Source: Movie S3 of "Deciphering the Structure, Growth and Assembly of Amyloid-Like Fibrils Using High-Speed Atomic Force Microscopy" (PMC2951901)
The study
The authors use high-speed atomic force microscopy (AFM) to film lithostathine, a protein that forms amyloid-like fibrils once its N-terminal end is cut off. Purified recombinant protein (no cells) is cut by trypsin added directly to the fluid cell, in Tris/NaCl buffer at pH 8, and is imaged on mica. The paper calls the single filaments protofibrils, and assemblies of them fibrils.

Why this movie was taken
It is part of the description of how fibrils are built and how they behave over time in liquid. The movie joins two separate sequences; where the cut falls is not stated. There is no fluorescent label: colour codes height, brighter being higher above the surface. The height scale is adjusted automatically during scanning, so brightness cannot be compared strictly between frames. Field 300 × 300 nm (128 × 128 pixels, about 2.3 nm per pixel); one image per second, played five times faster. No clock or scale bar is printed.

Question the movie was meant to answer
What shape and organisation do the fibrils have, including at their ends, and do these change during imaging?

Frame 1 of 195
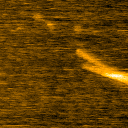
Lithostathine, a protein secreted by the pancreas, is soluble until trypsin removes its short N-terminal peptide. The remaining globular core then self-associates into amyloid-like fibrils, described in other work as quadruple-helical filaments [PMC9369050]. The protein also makes up protein plugs that precede pancreatic stones [PMC9791725], and it is raised early in Alzheimer's disease [PMC9369050]. Here trypsin cuts purified protein in the fluid cell, so any assembly reflects contacts between the cut molecules, plus whatever the mica contributes by adsorbing them. Protofibrils can pair laterally into thicker fibrils, and their ends are where subunits would be expected to join or leave. The experiment asks how the protofibrils are arranged, especially at those ends, and whether the arrangement is fixed or changes.

Assembly is already well advanced: a fibril enters the field and splits into two arms with free ends, probably two protofibrils that are joined along the shaft but unpaired at the tip. The arms end unevenly, one reaching some 40 nm from the other's tip, so they need not have grown in register. Beyond the fork the shaft stands higher, as expected if the filaments overlap or wind around each other there. Faint low patches nearby may be small oligomers or loosely adsorbed protein. One frame cannot tell whether the fork is opening, closing or stable.

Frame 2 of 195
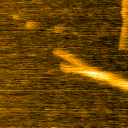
The fork keeps its shape over this second: the two tips remain about 40 nm apart and the arms join at nearly the same distance behind them. The fibril and the faint oligomer-like patches shift together by about 50 nm, so the advance of the tips is the imaged area moving, not growth. The unpaired ends therefore neither zip together nor peel apart appreciably, which suggests that mica holds them down or that lateral contacts change slowly. The lower arm looks slightly straighter, but drift during the scan could cause that.

More of the shaft is now exposed, and it rises at the junction, dips, then rises again roughly 70 nm further on. Two filaments winding over each other could give this alternation, but one interval does not establish a helical period. A second filament comes into view on the far side of the fork, having been outside the field before. Its abrupt end may be a true terminus, or the filament may have moved during scanning.

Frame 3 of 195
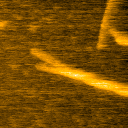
The fork again holds its shape, so over these two seconds its unpaired protofibril ends neither zip together nor separate measurably. The tips remain about 40 nm apart while fork and patches shift together by another 50–60 nm, again movement of the imaged area.

The shaft keeps its alternation in height: two rises remain about 70 nm apart, with a possible third at the field edge. Their persistence favours a built-in feature, such as protofibrils winding around each other, but does not yet prove a helical period.

The neighbouring filament ends at the same place relative to the fork, favouring a true terminus over the scanning movement considered earlier. Its changed slant could be slight pivoting or uneven drift. Beside it, a higher fibril comes into view, narrowing to a low tip close to the filament; one protofibril may extend past its partners. Whether the two touch or are bonded cannot be told.

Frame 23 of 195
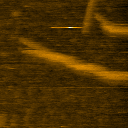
The fork sheds its first piece: the upper arm loses about 20-25 nm of its end. For most of these 20 seconds nothing is gained or lost, and the upper tip only wobbles, its last few scan lines sometimes displaced as if that end were loosely held. Then, between the last two images, the tip jumps back toward the shaft while the lower arm, the neighbouring filament, the nearby patch and the shaft's first rise stay where they were. Drift, which has slowed to about 45-50 nm over the whole interval, cannot move one tip alone. Zipping is excluded because the fork remains open.

A loss this abrupt fits a short segment breaking off or lifting from the mica better than subunits leaving one by one. A tall scan line crosses the bare mica nearby in the same image; it could be the freed piece dragged by the probe, or only unstable tracking, and it also rescales and dims the whole image. One image cannot show that the loss is permanent.

The shaft now shows three clear rises about 70 nm apart, each an oblique ridge crossing from one edge to the other. Two similar intervals make winding protofibrils more likely than a chance overlap. The adjacent fibril keeps its low, tapered tip, again consistent with protofibrils ending at different lengths.

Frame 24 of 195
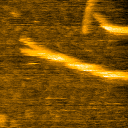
The upper arm's loss holds: over this second its tip stays at the new, shorter position relative to the nearby patch and the neighbouring filament, and every other fibril end keeps its place to within a few nanometres. No further gain or loss of protein is detectable. The whole image is brighter because the tall scan line has gone and the height scale has reset, not because the fibrils have thickened. The fork tips are now only about 25-30 nm apart because the upper arm has shortened to end nearly level with the lower one, not because the arms have zipped.

Within this one frame, heights can be compared. The fork arms and the neighbouring filament are similarly low, while the shaft is higher, which fits single protofibrils, or thinner bundles, combining into a thicker fibril. The adjacent fibril drops in height about 35 nm behind its tip, where it also bends, strengthening the case for one protofibril outrunning its partners. The shaft's three oblique rises persist, spaced about 60-70 nm apart, still consistent with winding.

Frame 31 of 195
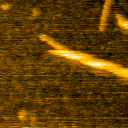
The fork loses a second piece, this time from the other branch: the lower arm now ends about 20 nm nearer the shaft. Its tip lies roughly 60 nm from the shaft's first rise, down from 70-80 nm a few seconds before, while the already shortened upper arm keeps its length and its place relative to the nearby patch. Drift of about 45 nm therefore cannot explain it. Zipping is unlikely too, because the fork remains open and the upper arm stays free.

The shortening appears in the last one to two seconds, which suits a short segment breaking off or lifting from the mica better than steady loss of subunits. With both arms now clipped within ten seconds, unpaired ends look like the weakest part of the assembly, and the probe may have helped. No fragment is seen nearby, and so brief a view cannot show that this loss is permanent.

The shaft's oblique rises persist at about 55-65 nm, so the winding looks undisturbed. A gap now separates the tapered fibril tip from the neighbouring filament, arguing against a bond there.

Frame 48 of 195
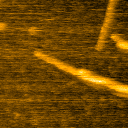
One branch of the fork loses the rest of its free arm while the other survives, so the bundle is shedding pieces rather than zipping shut. The lower arm disappears within about three seconds. The thick part of the fibril then begins roughly 90 nm behind the surviving tip, holds there for about eight seconds, and retreats another 15–20 nm in a second, equally quick step, leaving about 105–110 nm of low, thin filament. Zipping would have thickened that filament. Bursts with pauses fit segments breaking off or lifting from the mica better than steady loss of single subunits; the probe may trigger them.

The loss first seen at the previous note has therefore persisted and spread. The surviving protofibril keeps its tip near the same patch, so its lengthening exposure is not growth, and it lies straighter after the second loss, perhaps because its partner no longer bends it. Oblique rises persist along the shaft, so the remaining bundle still looks wound. The neighbouring ends keep their spacing, arguing against general disassembly.

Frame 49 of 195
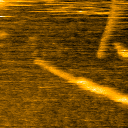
The fibril has paused again. In the second after the last loss, the surviving protofibril keeps its length and no further piece leaves its partners: the thick bundle still begins about 105-115 nm behind the thin tip. All fibril ends and the upper patch shift together by about 20 nm, so this is drift rather than growth or sliding. The same drift brings the edge of a much taller body into the field, probably a larger fibril or aggregate. The pause continues the pattern of abrupt losses separated by quiet periods, although one second is too short to show that the new end is stable.

The bundle still starts at a sharp step in height and width, more like a blunt broken end than gradual fraying. Its rises stay about 45 nm and then 63 nm apart, so the winding behind the break has not visibly loosened. The shorter first interval may reflect filaments settling differently near the break. Bright scan streaks away from the break, mostly level with the tall body, could be loose protein caught by the probe, but could equally be unstable tracking, so they do not identify the lost segment.

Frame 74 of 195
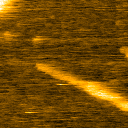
The neighbouring filament leaves the surface as one long piece: about 150 nm of it lies intact in one image and is gone in the next, a second later, with no sign of its end retreating first. Gradual loss of subunits would have moved the tip back step by step, so the whole stretch more probably detached from the mica or was swept off by the probe, intact or in pieces. A brief streak where the tip had been, and later a faint patch close to its former path, may be remnants. This weakens the earlier argument against wider loss, although poor anchoring fits better than chemical disassembly.

The fibril itself hardly changes. Its surviving protofibril keeps its place relative to the nearby patch. The thick bundle begins about 118 nm behind the tip in the first seconds and 125-130 nm behind it from about the time the neighbour leaves; a further small piece may have gone, or the broken end may have settled, and this 10 nm is close to the measurement error. Its uneven height persists, with no visible unwinding. The adjacent tapered fibril also survives, but its tip is now too close to the field edge to judge its shape.

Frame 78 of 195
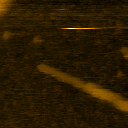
The fibril stays paused for these four seconds. Its surviving protofibril extends about 130 nm beyond the thick bundle at both ends of the interval, and its tip keeps its place beside the two nearby patches to within about 5 nm. Neither subunit exchange at the tip nor further shedding is therefore detectable. The departed neighbouring filament does not return, so its loss was not a brief tracking failure. Everything looks dimmer only because one tall scan line has reset the height scale.

The shed partner's remaining end keeps a blunt shoulder along one edge of the bundle, with a higher ridge running obliquely behind it. This suggests that the partner lies beside the survivor at the break and begins to cross over it farther along, consistent with winding that has not relaxed. Stable contacts within the bundle, adhesion to mica, or both could hold it there. A faint spot between the bundle and the tapered fibril could be newly adsorbed protein, but it is clear in only one image.

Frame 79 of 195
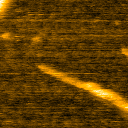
The fibril remains paused for another second. Its surviving protofibril still extends about 130 nm beyond the thick bundle, and its tip keeps its place relative to the nearby patches to within a few nanometres, so neither subunit exchange nor further shedding is detectable. The stronger contrast comes from the height scale resetting after the tall scan line, not from thickening. The thin protofibril also looks slightly narrower, but this is probably the same contrast and noise change rather than lost protein.

Within this frame, the bundle stands higher than the protofibril, with a small rise at the shed partner's broken end, a larger oblique one about 35 nm behind, and another roughly 65 nm farther on. These intervals resemble those seen just after the break, so the remaining partner probably still crosses over the survivor without unwinding. The faint spot between bundle and tapered fibril is no longer distinct, so it was probably transient protein or noise rather than stable adsorption.

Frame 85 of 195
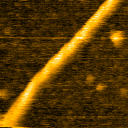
The movie's cut almost certainly falls just before this frame, so the new fibril is a different assembly and not the paused one regrown. Within one second the orientation, the free end and all the surrounding patches are replaced, which drift or assembly could not do. Up to the cut, the first fibril stayed paused: its lone protofibril still reached about 125-130 nm beyond the bundle. Its tip blurred across a few scan lines, then recovered within a second, probably a brief wobble or probe contact rather than subunit loss.

The new fibril crosses the whole field with no clear free end, so exchange at termini cannot be judged here. It is nearly straight, with a gentle bend, as expected of a stiff bundle held on mica. Its height varies along its length, but the rises are irregular and no winding period can be read yet. One flank slopes more gradually, which could be a lower protofibril alongside or the probe trailing off the edge. Nearby compact patches are probably adsorbed protein or small oligomers.

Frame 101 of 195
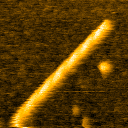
This fibril also sheds protein from its end. When the end first comes near the field, the bundle stops at a shoulder and a thinner strand runs on beyond it and out of view, reaching at least 145-150 nm from the large patch. A second later the thin strand ends inside the field, some 135-138 nm from the patch, and in the next image that tip is bent, as a loose end would be. The terminus then slips out of view for about five seconds, and when it returns it is blunt and only about 105-112 nm away, near where the shoulder had been. The patches' own spacing is the same to within about 2 nm in the images that show the thin tip and in the last one, so drift does not explain the loss. A protruding protofibril breaking off or lifting, in at least one step and probably two, fits, as in the first sequence. No growth is evident.

The fibril's strong bend partway through coincided with compressed patch spacing, so it was mostly drift; the gentle bend noted earlier may be too. The same lurch of the imaged area briefly shows the end of another, lower filament well away from this one. Oblique rises now lie roughly 40-50 nm apart, tentatively suggesting wound protofibrils. The sloping flank persists on the same side, so a lower protofibril and probe trailing both remain possible.

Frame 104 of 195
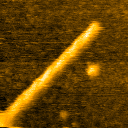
The fibril neither grows nor shrinks at its end over these three seconds. The blunt tip stays about 107–109 nm from the large patch while the whole scene drifts by roughly 30 nm, so the short, thin extension suspected lost earlier has neither been rebuilt nor followed by another loss. Any subunit exchange is again too slow to detect.

The bundle's internal order looks equally fixed. Its rises travel with the fibril, the nearest three lying about 33, 80 and 120–125 nm behind the tip at both ends of the interval, which strengthens the case for wound protofibrils over noise. Their 40–50 nm spacing is shorter than in the first fibril, perhaps because it contains a different number of protofibrils or is wound more tightly.

The slight bend at the far end disappears, probably scan distortion easing rather than real flexing. The widening there has an edge parallel to the scan lines, so it is not good evidence of a branch.

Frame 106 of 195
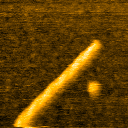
The fibril stays intact over these two seconds, with no detectable gain or loss of subunits at its blunt end. Its tip seems about 10 nm nearer the large patch halfway through, but the spacing between the two patches shrinks in the same proportion. The tip then returns to its earlier distance, so drift during the scan explains the change better than shortening. The fibril's brief change of slant has the same cause.

The bundle's inner order also holds: several rises still lie about 40–50 nm apart, as expected if protofibrils remain wound together, although the first rise behind the tip is now drawn out and harder to place.

The widening at the far end was dismissed too firmly earlier: it shifted only slightly, together with the nearby small patch, before both left the field, so a branch or crossing filament remains possible. The large patch gains a faint tail, perhaps loosely held protein, but this could be uneven scanning.

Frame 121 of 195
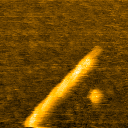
The second fibril sheds the end of part of its bundle in one abrupt step while an underlying protofibril survives, much as the first fibril did. The end is blunt for the first nine seconds. A notch that crosses it about five seconds in is only a passing disturbance, since the end is whole again in the next image, but it hints that the end protein is loosely held. Then, within a single second, the last 25-30 nm of the bundle drops to about half its height, and a second later what is left there has narrowed by roughly a third. A thin, low extension now reaches 30-38 nm beyond a stepped shoulder. The tip stays roughly 112-120 nm from the large patch throughout, so this extension is not growth or sliding outward: it was uncovered.

Subunits leaving one by one from the end would have moved the shoulder back gradually, so a segment breaking off or lifting, perhaps under the probe, fits better; the narrowing a second later may be a remaining strand following it. The survivor continues one edge of the bundle, so the lost protein lay on top and along the other flank.

Behind the shoulder, rises remain at about 45, 80 and 130 nm from the tip, close to their earlier places, so the remaining bundle has not visibly unwound.

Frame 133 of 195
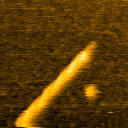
The second fibril pauses after its loss: over these 12 seconds no further piece of the bundle visibly leaves, and the tip of the exposed protofibril neither grows nor retreats. It stays about 112-121 nm from the large patch with no trend, and the bundle's first rise remains about 40 nm behind it. Like the first fibril, this one shows shedding followed by quiet, as expected if loose end segments go readily while the rest is held by lateral contacts or by the mica.

The only hint of movement is at the shoulder, which seems to creep about 5 nm toward the tip in the first few seconds and then stops, leaving roughly 25-28 nm exposed. The broken end could be settling, or a few subunits could have been added back to it, but the shift is too close to the error to choose. The extension's width varies by a few nanometres without lasting change: it looks broader for a second or two, then about as narrow as just after the loss, so there is no sign of a strand coming off its side.

A second rise remains roughly 80-90 nm behind the tip, but those farther back blur together, so the winding is neither strengthened nor contradicted.

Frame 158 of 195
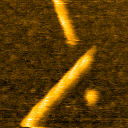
A second fibril arrives on the surface already assembled, and one image catches it landing. The mica is bare in one frame. In the next, its upper stretch is in place while the rest appears as scattered, displaced scan lines off to one side, as a filament still swinging under the probe would give. A second later the whole 110 nm lies smooth, with its end in a new place, and the patch and the older fibril have hardly moved, so drift did not bring it in. Growth would have to run at 50 nm per second or more; a fibril in a companion film of this protein lengthens at only about 24 nm per second, with a sharp, steady tip. This one more probably settled from solution or was swung or pushed in from outside the field, the reverse of the neighbouring filament's loss in the first sequence. Its end then keeps its place, about 50-55 nm from the older fibril's tip, for the next 13 seconds. Its height resembles that of the older bundle, so it is probably itself several protofibrils. Displaced scan lines recur along it and at its blunt end, suggesting that it is weakly held.

The older fibril stays paused: its low extension still reaches about 38 nm beyond the first rise. The two ends neither join nor approach, so this close neighbour has not prompted end-to-end joining.

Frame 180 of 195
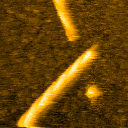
Neither fibril gains or loses measurable protein over these 22 seconds. The older fibril's low extension looks fainter and a little shorter in the last several seconds, but its tip still lies about 112-117 nm from the patch and 33-36 nm beyond the first rise, within a few nanometres of where it began. Any real shortening is below about 5 nm, so the faintness is better explained by poorer probe tracking of a thin, mobile tip than by a piece breaking off. The shoulder behind it lies perhaps 3-5 nm nearer the tip than before, which again is too little to call growth.

The new fibril's end neither grows nor retreats, supporting arrival as a finished piece. Many scan lines are displaced along its last stretch several seconds before the last image, then mostly recover, while the older fibril stays smooth: it is probably held less firmly. The ends are now about 60 nm apart and still unjoined. Behind the extension, rises roughly 40-55 nm apart suggest the winding persists.

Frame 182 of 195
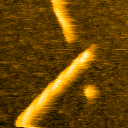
Neither fibril gains or loses measurable protein at its end over these two seconds. The older fibril's low extension still reaches about 30-35 nm beyond its first rise, as before within error, and its tip stays about 112-114 nm from the patch. It looks a little clearer now, which fits poor tracking as the reason for its recent faintness. The two fibril ends remain about 60 nm apart and unjoined.

A tall streak briefly touches the older fibril's flank for one scan line and then vanishes without leaving a notch there. Loose protein caught by the probe, or a feedback error, would fit better than a piece shed from the fibril. It also explains the passing dimness.

The newcomer's gradual flank faces the same scan direction as the older fibril's, although they lie at different angles. This favours probe trailing over the lower protofibril suggested earlier. The bundle's rises, still roughly 40-55 nm apart, are consistent with persistent winding.

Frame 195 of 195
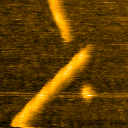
The two fibrils stay paused and unjoined through these last 13 seconds, with no detectable growth or loss at either end. The older fibril's thin protofibril still reaches about 33 nm beyond the first rise and ends about 110-115 nm from the patch, clearly visible throughout. The newcomer's end remains 55-60 nm away; a displaced scan line there again suggests a loosely held tip, while a faint spot beside it came and went, probably transient protein.

The older bundle's rises remain about 40-50 nm apart, consistent with persistent winding, although a tall scan line over the patch has flattened the contrast.

Overall, the movie shows wound-looking bundles whose protofibrils end unevenly. Their shafts endure while end segments or whole filaments leave or arrive abruptly. Lateral contacts and mica adhesion probably both hold them, and probe forces may trigger some losses.

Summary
Trypsin-cut lithostathine associates into protofibrils, which bundle into fibrils. Assembly was already advanced when filming began, so the movie shows mainly persistence and loss. In the first sequence (0 to about 84 s), a fibril ends in a fork of two unequal arms. The upper arm abruptly loses 20-25 nm at about 22 s. The lower arm shortens by about 20 nm at 29-30 s, then disappears over about three seconds. A further step at about 42 s leaves a lone protofibril about 115 nm long, and 125-130 nm from about 60 s until the cut. A neighbouring filament, about 150 nm of it in view, vanishes between two images at about 60 s.

The second sequence (about 84-194 s) follows another fibril. A thin strand protruding from its end is lost between about 90 and 98 s; at about 115 s the last 25-30 nm of part of its bundle goes within a second, exposing a low protofibril. An already assembled fibril lands at about 143 s and stays separate. Lateral contacts and mica adhesion probably stabilise the shafts, and the probe may trigger some losses.

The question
The movie answers this partly. The fibrils are long, fairly straight bundles with repeated oblique rises, probably protofibrils crossing or winding around each other (frames 23-24, 79, 104). Their ends are uneven: forked (1-31), stepped with a lone protofibril (48, 79, 90-91), blunt (101-115), or with a short low extension (121, 195). End organisation changes abruptly between quiet periods (23, 31, 34, 43, 99, 116), while the shafts show no visible unwinding. No growth at a tip is detectable, although a fibril in a companion film, taken at the same field size and frame rate, lengthens by about 24 nm per second, so growth of that kind would have been seen. The number of protofibrils, true helical winding and its handedness stay unresolved here, although other work describes these fibrils as quadruple-helical filaments [PMC9369050]. Losses from breakage, detachment or probe force cannot be separated.

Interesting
1. End segments leave in bursts of roughly 20-40 nm, from both fork arms and from both fibrils, and often expose a surviving protofibril. Contacts along a protofibril, or its adhesion to mica, may be stronger than some contacts between protofibrils. I am fairly sure of the steps in both fibrils and unsure of the cause. Varying probe force and comparing continuously scanned fibrils with ones left unscanned would test this.

2. Rises are usually 60-75 nm apart in the first fibril, before it breaks, but about 40-50 nm in the second. This could mean different protofibril numbers or packing. My confidence is moderate, because drift distorts lengths and only two fibrils are compared. Drift-corrected, height-calibrated AFM of many fibrils, with cryo-EM, would test it.

3. One long filament leaves and a finished fibril arrives within one or two images, the second caught while still loose, so surface coverage can change without subunit addition. I am fairly sure both are too fast for ordinary end growth or shrinkage, but not whether they came to or from solution. Wider-field imaging of preformed fibrils without new cut protein, at different probe forces, would help.

